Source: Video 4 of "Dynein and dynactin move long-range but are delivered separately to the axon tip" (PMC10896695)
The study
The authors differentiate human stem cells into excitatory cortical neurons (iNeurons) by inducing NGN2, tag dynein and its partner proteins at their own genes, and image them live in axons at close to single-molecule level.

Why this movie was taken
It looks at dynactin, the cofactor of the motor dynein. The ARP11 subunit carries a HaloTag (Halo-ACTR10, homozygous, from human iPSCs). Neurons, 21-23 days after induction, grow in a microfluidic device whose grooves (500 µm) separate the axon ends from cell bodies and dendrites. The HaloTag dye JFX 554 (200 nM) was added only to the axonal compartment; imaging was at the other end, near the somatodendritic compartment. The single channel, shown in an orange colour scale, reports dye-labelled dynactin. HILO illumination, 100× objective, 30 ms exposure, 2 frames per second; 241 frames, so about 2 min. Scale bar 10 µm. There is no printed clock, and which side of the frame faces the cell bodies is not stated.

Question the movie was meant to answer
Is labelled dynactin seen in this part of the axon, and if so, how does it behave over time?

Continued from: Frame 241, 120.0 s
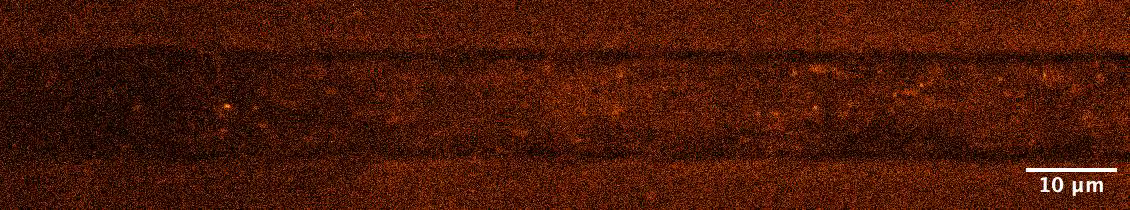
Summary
Dynactin joins dynein and a cargo adaptor into a processive motor complex that hauls cargo along axonal microtubules toward the soma. Here, sparse labelled dynactin is carried through the groove mainly toward its dark end, which is probably the soma side. One edge cargo runs from about 8.5 to 35.5 s, and a paused cargo resumes travel by 17 s. From 28 s more arrive. Three cross most or all of the remaining field with their dynactin on: about 98 µm (36-81 s), 99 µm (68.5-118 s) and 86 µm (77.5-120 s), each averaging 2.0-2.2 µm/s despite slowdowns below 1 µm/s. A broad carrier travels 70 µm (73.5-118 s) and proves compact when it comes into focus at 113-115 s. Carriers speed up, slow and pass one another independently, so pace is probably set locally. A few dim spots run the other way at 4.0-4.5 µm/s (25.5-30, 66.5-69.5 and 87-92.5 s), probably on kinesin. Other spots hold, waver or creep, as docked or tethered dynactin would, though some may be trapped dye.

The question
Yes: labelled dynactin is seen in this proximal part of the axon, and the movie answers this clearly. Its brightest spots mostly move in directed runs at about 1-3 µm/s with pauses and no sustained reversals; 17-35, 36-81 and 68.5-120 s show this best. At least a dozen runs go this way, against three clear fast runs of 13-22 µm the other way. A minority stay put, jiggle or creep.

The wider implication, that dynactin stays with its carrier along the whole axon, is supported but not proved. Single carriers keep dynactin for nearly 100 µm, a fifth of the groove. The movie shows neither the dye's confinement nor cargo identity, so dye leakage or exchange elsewhere remains possible. The soma side is not stated; the retrograde direction is inferred from dynein biology, and the study's companion movie of tagged dynein, described as retrograde, also runs toward its dim end.

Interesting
1. Some dynactin runs backward, fast. A spot that had crept in and docked near the dark end by 48 s left at 66.5 s at 4.3 µm/s away from that end. Dynactin may ride as a passenger on kinesin cargo and be sent out again. In other neurons kinesin-1 carries dynein outward in short events near 1 µm/s (PMC4893161), so these faster runs may use another kinesin or be vesicle-borne. I am confident of the runs, less so of the motor; a minority axon of opposite orientation could also explain them. Co-imaging kinesin-1 or kinesin-3 and marking axon polarity would test this.

2. Dynactin can stay on a stalled carrier. A steady runner stopped at about 102.5 s, slipped back under 1 µm and kept its signal to about 115 s. The motor complex may survive arrest. I am confident of the stall, less so of intact complexes. Two-colour imaging of dynein and dynactin, with and without kinesin inhibition, would test this.

3. A dim follower with roughly half the signal of a brighter cargo averaged the same speed (about 1.9 µm/s, 88.5-92 s), so dynactin number may not set speed. Confidence is low: focus and incomplete labelling affect brightness, and only two cargoes were compared. Photobleaching step counts paired with velocities from many tracks would test it.

